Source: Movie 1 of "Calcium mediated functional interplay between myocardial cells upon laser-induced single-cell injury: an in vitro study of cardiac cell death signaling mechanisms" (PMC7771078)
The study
The authors culture heart cells from embryonic rats (18–19 days post fertilization), kill single chosen cells with a pulsed UV laser (355 nm), and film calcium in the other cells. They compare mixed cultures with cultures enriched in or depleted of heart muscle cells (myocytes); for simplicity they call all non-myocytes fibroblasts.

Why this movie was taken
It is the mixed-culture (coculture) case in which one myocyte is the target. The chosen cluster holds many beating myocytes with some non-myocytes among them. All cells are loaded with the dye Fluo-4AM (green, brighter when intracellular calcium rises); in beating myocytes calcium rises and falls with contraction and relaxation. A red circle marks the target cell. Single-panel confocal view, 20x objective, recorded at 160 ms per frame. The printed clock (min:s) runs from -00:18 to 02:22, with ablation at 0. Scale bar 50 µm.

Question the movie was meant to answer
Does killing one myocyte affect calcium and rhythmic activity in other cells of the culture, and if so where, when and for how long?

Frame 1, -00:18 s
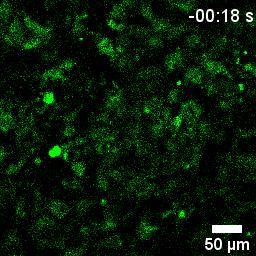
Cultured embryonic rat heart cells form a connected sheet here, in which beating myocytes lie among non-muscle cells, called fibroblasts in this study. In a working myocyte, each action potential opens L-type calcium channels, and the entering calcium triggers a larger release from the sarcoplasmic reticulum through ryanodine receptors. The cell contracts, then SERCA and the sodium–calcium exchanger clear the calcium so it relaxes. Gap junctions are known to pass the depolarization between myocytes, so a cluster beats nearly together. Fibroblasts do not fire this way, but in other cultures they can couple weakly to myocytes and can raise calcium through IP3-driven store release, for instance when ATP binds their receptors. Killing one myocyte therefore tests two routes: disturbance through the electrical network, and a damage signal through junctions or the medium.

Eighteen seconds before ablation, most cells hold low calcium: Fluo-4 is dim across most of the sheet, with moderately brighter cells toward the edges. This fits a relaxed phase between beats, though one frame cannot show rhythm or separate quiet myocytes from fibroblasts. A few compact, rounded, very bright bodies near the cluster are probably calcium-overloaded, dying or loosely attached cells, or they simply hold more dye.

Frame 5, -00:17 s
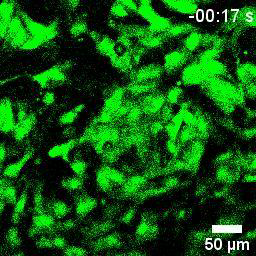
The myocytes fire one shared beat, which confirms that the dim state before was diastole. Within about 320 ms Fluo-4 jumps throughout the central cluster and in cells well outside it, across some 400 µm. Calcium diffusing from cell to cell would be far too slow for this, so an action potential probably spread through gap junctions and triggered store release in each cell. Cells at the top of the field brighten one scan later. That may be partly the line-by-line scan, which could have passed them before the beat began, so I would not read a direction from it.

By the current frame the cluster's interior is already dimming, as expected when SERCA and the exchanger clear calcium, while many surrounding cells remain bright. The dark patches among them are probably unresponsive fibroblasts or gaps. One rounded body at the cluster's flank stays compact and does not join the rise, which fits a non-excitable or dying cell.

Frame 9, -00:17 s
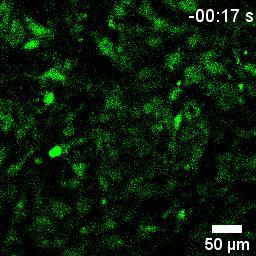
The myocytes are now relaxing together as they clear the calcium released during the beat. Fluo-4 falls across the cluster and the surrounding cells mostly within the first 320 ms, then more slowly over the next 320 ms, leaving nearly the diastolic level seen before the beat. A fast phase followed by a slow tail fits strong pumping while calcium is high, weakening as it drops. In adult rat myocytes SERCA does most of this work; in these embryonic cells the sodium–calcium exchanger probably carries a larger share, since fetal myocytes have a sparse sarcoplasmic reticulum and rely more on the outer membrane (PMC11432613).

Cells beyond the upper edges of the cluster were brightest at the peak and still sit slightly above its interior. They may clear calcium more slowly or simply hold more dye. A rounded body at the cluster's flank and a spindle-shaped one inside it stay bright while their neighbours empty, so their signal does not follow the beat. The shared fall gives a pre-ablation reference for normal recovery.

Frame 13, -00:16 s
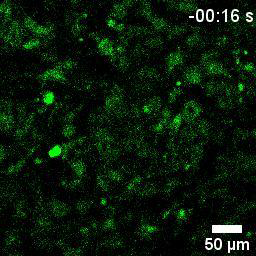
The cells are finishing their relaxation, and no new beat starts during these roughly 640 ms. The cluster's interior hardly changes, so its myocytes are already near diastolic calcium, while cells beyond its upper edges keep losing Fluo-4 signal. Their continued fall favours slower calcium clearance over dye loading alone, although the brightness they retain may still reflect more dye. Such cells probably have fewer SERCA pumps or less exchanger activity, or released more calcium at the peak; Fluo-4's own buffering would also stretch the tail.

The spindle-shaped cell inside the cluster now dims as well, so my earlier reading that it ignores the beat was probably wrong: it may simply recover late, unless relaxation has shifted it slightly out of focus. The two brightest rounded bodies stay bright, still consistent with damaged or heavily loaded cells outside the rhythm. The culture is therefore resting between beats, waiting for its next pacemaker depolarization.

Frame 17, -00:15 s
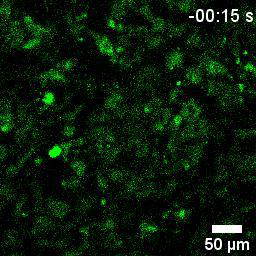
The myocytes stay in diastole for another 640 ms, with no synchronous calcium rise. Fluo-4 in the cluster and most surrounding cells now stays level within frame-to-frame noise, so the slow tail seen beyond the cluster's upper edges has largely ended. Cells there that still look brighter than the cluster are holding a steady level, which points to higher resting calcium or more dye rather than unfinished clearance.

About 2.2 s have passed since the beat, so the resting pause clearly outlasts the calcium transient, which was over within roughly a second. During it, the pacemaking cells are probably drifting slowly toward threshold, though Fluo-4 cannot report that voltage change.

At the far left of the field, one cell shows a compact brighter spot in the last frame only. It could be a small spontaneous store release, but a single frame cannot establish that, and its neighbours do not follow. The two bright rounded bodies remain unchanged, still outside the rhythm.

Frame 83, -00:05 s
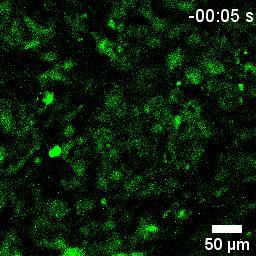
The myocytes are beating together in a slow, repeating rhythm, and the next beat appears to be starting now. Four more shared beats have passed since the first, mostly 2.6 s apart, the last of them about 7 s before ablation. Each falls mostly within 320 ms and is followed by a rest near diastolic calcium. In the current frame only cells along the bottom edge brighten again, about 2.9 s after the previous onset, so this pause is slightly longer than the others. Those cells may lead, but if the scan runs top to bottom, depolarization could instead have arrived just as the last lines were recorded, so they cannot be called the pacemaker.

Cells beyond the cluster's upper edges again recover later than its interior, so this difference is probably a stable property of calcium handling. The spindle-shaped cell also stays bright after its neighbours empty, then dims, supporting slow recovery rather than independence from the beat. The far-left cell's bright spot has not persisted. This sets the pre-ablation baseline: synchronous beats separated by full calcium recovery.

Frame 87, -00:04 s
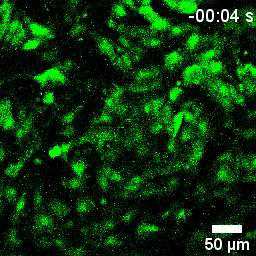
The beat that was starting along the bottom edge has swept the whole culture, but the target myocyte no longer takes full part in it. In the earlier beats Fluo-4 at the target site rose as high as in the cells touching it; in this one it reaches only about 0.6 of their level, leaving a small dark patch inside the bright cluster. The clock still reads 4 s before ablation, so either the first laser pulses have already injured this cell, or it has begun to lose dye or responsiveness for another reason. The patch lies at the target, which makes the laser the likelier cause.

Everywhere else the beat looks normal. Cells at the top are fully bright in the scan after the bottom edge lit up, which argues against a slow upward wave and favours near-simultaneous electrical activation, and Fluo-4 then falls steeply over about 320 ms. Because cells near the top are sampled sooner after a beat, part of their slower recovery may not be biological. The spindle-shaped cell and several cells outside the cluster still hold calcium longer than neighbours on the same scan lines, probably through slower removal or greater release.

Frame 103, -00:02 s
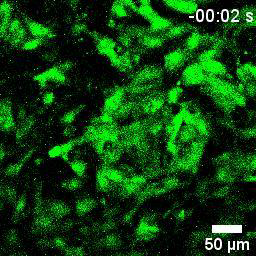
The network fires again 2.2 s after the last beat, but the target myocyte stays dark throughout, so by about 2 s before the displayed ablation it has stopped producing a calcium signal. Its patch holds only about 0.3 of the Fluo-4 of its neighbours, against equal levels in the early beats. Just before this beat, brief single-line flashes cross the target; these are probably scattered laser light, so the pulses were most likely already being delivered.

The beat itself is abnormal. It is weaker than the last, reaching roughly half to three quarters of the earlier peak in the cluster and in cells to the left, though the whole field dims just beforehand and a shift of focus could lower it. Cells to the left of and below the cluster already clear their calcium. The cluster does not: about 0.6 s after the beat began, when it had always been falling, its signal is still rising, and so is that of cells above it and to its upper right. Injury of the target is therefore probably already disturbing calcium in its neighbours, through continued entry, store leak or calcium passed across junctions.

The brightest rounded body stays high throughout diastole.

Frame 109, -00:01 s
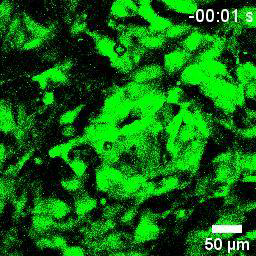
Calcium keeps accumulating in the cluster while the clock still reads one second before ablation, and the target now stands out as a dark slit about 40 by 14 µm among loaded neighbours. The slit holds less than a fifth of the Fluo-4 around it, as expected of a cell that has lost its dye, so laser injury probably came before the displayed zero and is driving this rise. The rise is steady over about a second, without the one-scan jump of a beat, which fits calcium leaking in or out of stores faster than SERCA and the exchanger clear it.

The loading is not confined to the cluster. Cells above it and to its upper right climb at the same time and miss their relaxation, whereas cells to the far upper left first dim after the last beat and only then begin to rise. Even dark gaps gain some signal and fine detail sharpens, so a focus or gain change adds to the brightening; it cannot explain why cells differ in timing or why the target alone stays dark.

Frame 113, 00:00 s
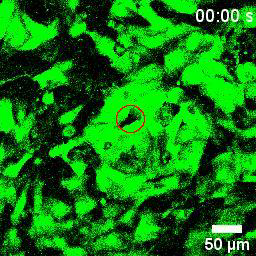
Cells to the left of the cluster fire a shared beat about 1.9 s after the last one, while the cluster and much of its right and upper surroundings stay loaded with calcium. As the clock reaches zero, Fluo-4 jumps within one scan in cells to the left, upper left and lower left, and the lower-left cells are already dimming in the next, as in a normal transient. Above and to the upper right of the cluster there is no separate jump, only a plateau close to the former beat peak. Electrical rhythm therefore persists at least on the left, while diastolic clearance has failed over an area much larger than the target.

The circle marks the dark slit, unchanged in size over the last half second. With its loss of signal over the preceding beats, it is best read as the injured target cell emptied of dye, so the printed zero comes after the first effects of the laser.

Injury could depolarize coupled myocytes or pass calcium through gap junctions before they close, and released ATP may add to this. Near-saturated signal may hide beats within the cluster.

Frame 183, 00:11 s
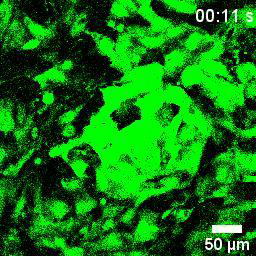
Eleven seconds after ablation the myocytes of the cluster still hold high calcium, and the disturbance reaches far beyond it. Cells above the cluster and to its upper right stay close to their former beat peak with only faint ripples, so they too have lost their diastole. Cells to the left, upper left and lower left keep beating, but from a diastolic level about three to five times the pre-injury one. Some of that increase is optical, since dark gaps are also brighter, but it cannot account for the lost relaxation on the right.

The beat visible on the left has also quickened, averaging about 2.2 s since zero against 2.6 s before. Injury current or ATP could push pacemaking cells toward threshold sooner. Their pacemaking therefore does not require normal calcium cycling in the cluster.

The dark slit has widened to about 50 by 40 µm, probably because the killed cell lost its dye and its neighbours contracted away. Between the lower right of the wound and the lower rim, a band of cells filled only during these seconds, later than the rim beyond it. Gap junctions, a diffusing signal such as ATP, or both could spread the load; the movie does not separate them. Saturation could hide small oscillations.

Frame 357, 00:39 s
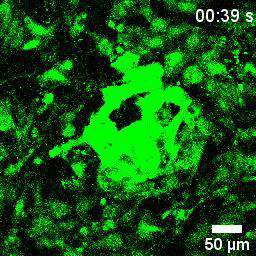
The overload is now retreating toward the wound from the outside in. Myocytes far from the target recovered first, within about 15–35 s, so cells above the cluster and to its upper right, which had lost their diastole, again empty between beats. The cluster's right and lower rim followed: its Fluo-4 now rises with the shared beat and falls to a low level over roughly half a second, whereas the core remains bright throughout. Outer cells probably took up less calcium, so SERCA and the exchanger have caught up. Near the wound, continuing entry, store leak or damage may still outpace removal, though saturation could hide beats there. Cells just above the cluster also stay bright through diastole.

The shared rhythm has slowed back to about 2.5 s, and its return in so many cells shows that they stayed excitable. Their resting signal is still above the pre-injury one, but dark gaps are brighter too, so some of that is optical. If gap junctions near the wound have closed, as calcium and acid together can make cardiac junctions do (PMC3607587), that would help protect the network.

The target gap grew to about 50 µm across, mostly by 17 s, and then held while its residual signal faded, consistent with a dead cell emptied of dye.

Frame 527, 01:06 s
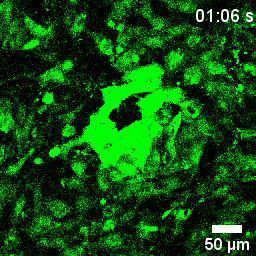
More myocytes are recovering from the overload and rejoining the shared beat, so for them the injury was reversible. Over these 27 s the loaded core has shrunk from its right, lower and upper-right sides. A cell just above the cluster, which stayed bright through diastole at 39 s, has begun to relax between beats, but only partly: its resting Fluo-4 is still about three quarters of its peak. Cells that regain transients must still be excitable and coupled, with working stores and calcium removal.

Recovery continues inward. Cells beyond about 110 µm from the target have long regained their diastole, those at 80–110 µm are doing so, and those nearer mostly remain loaded. A dose that falls with distance from the killed cell would explain this. It is also patchy: a narrow strip on the right stays brighter than recovered neighbours, and the upper core remains loaded, so membrane damage and pump capacity probably matter too. Core cells bordering the gap still show almost no diastole, though saturation could hide beats.

The gap barely changes, so its edges no longer retract or close. Outside, full recovery and an interval near 2.4 s suggest that the retreating overload does not reset the pacemaker.

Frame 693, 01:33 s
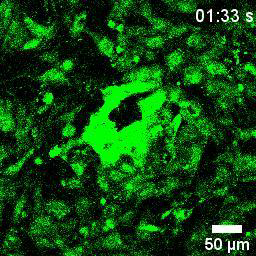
The overload keeps shrinking toward the wound as another group of myocytes regains a working calcium cycle. The upper lobe of the core, still loaded at 66 s, now relaxes between beats, though incompletely: its resting Fluo-4 has fallen but remains well above half of its peak. The cell just above it is further along and now loses more than half of its signal in diastole. A small cell at the core's upper right and parts of the right and lower margins have recovered too. In the upper lobe much of the rise is still present about 0.3 s after a beat, when most distant cells have largely emptied, and it needs roughly a second to settle. SERCA and the exchanger are probably still working off an excess calcium load there.

The remaining core is mainly cells bordering the gap, so closeness to the killed cell probably sets most of the dose, with individual cell properties adding patchiness. Cells to the right and lower right of the gap still rest high but now make shallow swings with the beat, while those on its left stay almost flat, where saturation could hide beats. The gap is stable, and the outer network still beats together and recovers fully.

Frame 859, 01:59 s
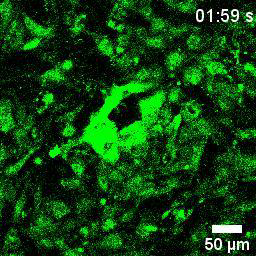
The overload has retreated to a smaller group of myocytes, and some cells touching the wound are now regaining control of calcium. Along the lower-right core, cells that were loaded at 93 s now return to much lower Fluo-4 after surging with the network. The core has also thinned at its upper-left margin, and the upper lobe rests lower than before.

Next to the gap, the right-hand and lower-right cells still rest well above normal, but have fallen below saturation, and their signal rises with the shared beat and falls again, probably while pumps work off a residual load. The lower-right cells also flicker irregularly between beats, with neighbouring parts of the area changing together, which distant cells do not do. Overfull stores releasing calcium spontaneously would explain this. Cells on the left of the gap barely swing, so they may be more damaged, more leaky, or cycling unseen near saturation. Direct contact with the killed cell therefore does not alone set recovery time.

The gap is nearly stable, with no sign of closure, while the surrounding myocytes still beat together about every 2.4 s and recover fully.

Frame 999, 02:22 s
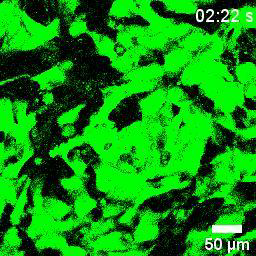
Most of the cluster has returned to the shared rhythm, but the myocytes along the left of the wound remain overloaded 142 s after ablation, with only shallow swings at each beat. On the lower right of the gap, cells that rested well above normal at 119 s now empty much further, leaving a thin bright strip, and the right-hand cell rests lower too. In the current frame they surge with the network, about 2.2 s after the previous beat, so pacing stays within its earlier range.

A small rounded area at the lower tip of the left core dims after the beat, brightens again during the network's diastole, then fades, and does so more than once. It is probably a partly recovered myocyte whose overfull store releases calcium spontaneously, as is known in overloaded myocytes; cells farther down do not follow.

The gap persists. One death therefore disturbed calcium across most of the field at first, for about 15–35 s in distant myocytes and for more than two minutes beside the wound. On the left the beat continued throughout and briefly quickened; elsewhere beats were faint or hidden until cells recovered. Whether the left-hand cells recover remains unknown.

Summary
Myocytes in this culture act as an electrically coupled network. Each shared depolarization, probably passed through gap junctions, triggers calcium release, and pumps and exchangers then clear it. Before injury, cells inside and outside the cluster fired together roughly every 2.6 s and emptied between beats.

The target faded before the displayed zero. At the beat 4 s earlier it reached only about 0.6 of its neighbours' signal, and at the next, 2 s before zero, it stayed dark; line flashes on it in between are probably laser scatter. From then on calcium climbed not only in the cluster but over most of the field. By 11 s the cluster was loaded throughout, cells above it and to its upper right had nearly lost their diastole, cells to the left beat from a raised level, and the dark gap was about 50 µm wide.

The overload then receded inward: distant cells by about 15–35 s, the rim by about 39 s, a cell above the cluster and the upper lobe gradually between 66 and 142 s, and cells on the lower right of the wound mostly after 93 s. Those on its left remained loaded. The beat seen on the left quickened to about 2.1–2.2 s for some 8–11 s around the injury, then returned to 2.4–2.6 s.

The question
Yes. Killing one myocyte raised diastolic calcium far beyond its neighbours and masked or stopped normal cycling in much of the culture. Cells 200 µm or more away were half recovered at about 16–25 s, cells at 80–110 µm at about 26–59 s, and some next to the wound not by 142 s. Rhythm was never visibly lost on the left, where it briefly sped up; above and to the upper right, beats were nearly invisible for about 25 s.

The movie answers clearly where and roughly when: see -00:15, -00:04, -00:01, 00:11, 00:39 and 02:22, and the kymograph. It answers duration only partly, because some cells had not recovered. A focus or gain change around ablation also brightened dark gaps, so levels before and after cannot be compared exactly, and the small resting excess left in distant cells at the end may be optical. It does not show whether loaded cells kept firing, since Fluo-4 saturates and voltage was not recorded. One target without a sham pulse also cannot identify the signal or separate myocyte loss from laser effects.

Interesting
1. Loading and recovery follow different patterns. Cells at all distances loaded within about the same second, with no outward wave that I can resolve, and a band below the wound filled only by about 8–10 s, after the rim beyond it. Recovery, in contrast, ran from far to near. Fast electrical spread of injury with a local dose that falls with distance would fit. I am confident of the recovery order, less of the loading, because optics changed then. Map dye coupling, or repeat with a gap-junction blocker, apyrase or purinergic blockers.

2. Recovering cells beside the wound flicker faster than the beat from about 90 s on, with adjoining areas changing together. Overfull stores may be releasing calcium spontaneously. I am fairly sure of the flicker there; at the rim between 14 and 40 s it cannot be told from noise. Image faster with a lower-affinity dye plus a voltage dye, and block ryanodine receptors.

3. The upper lobe rejoins with slow relaxation: about 40% of its rise remains 0.6 s after a beat at 95–110 s, against about 10% before injury. Rim cells show no consistent broadening. This suggests pumps working off residual calcium close to the wound. I am moderately sure; focus shift could contribute. Use a ratiometric dye, partly inhibit SERCA or the exchanger, and include sham pulses.

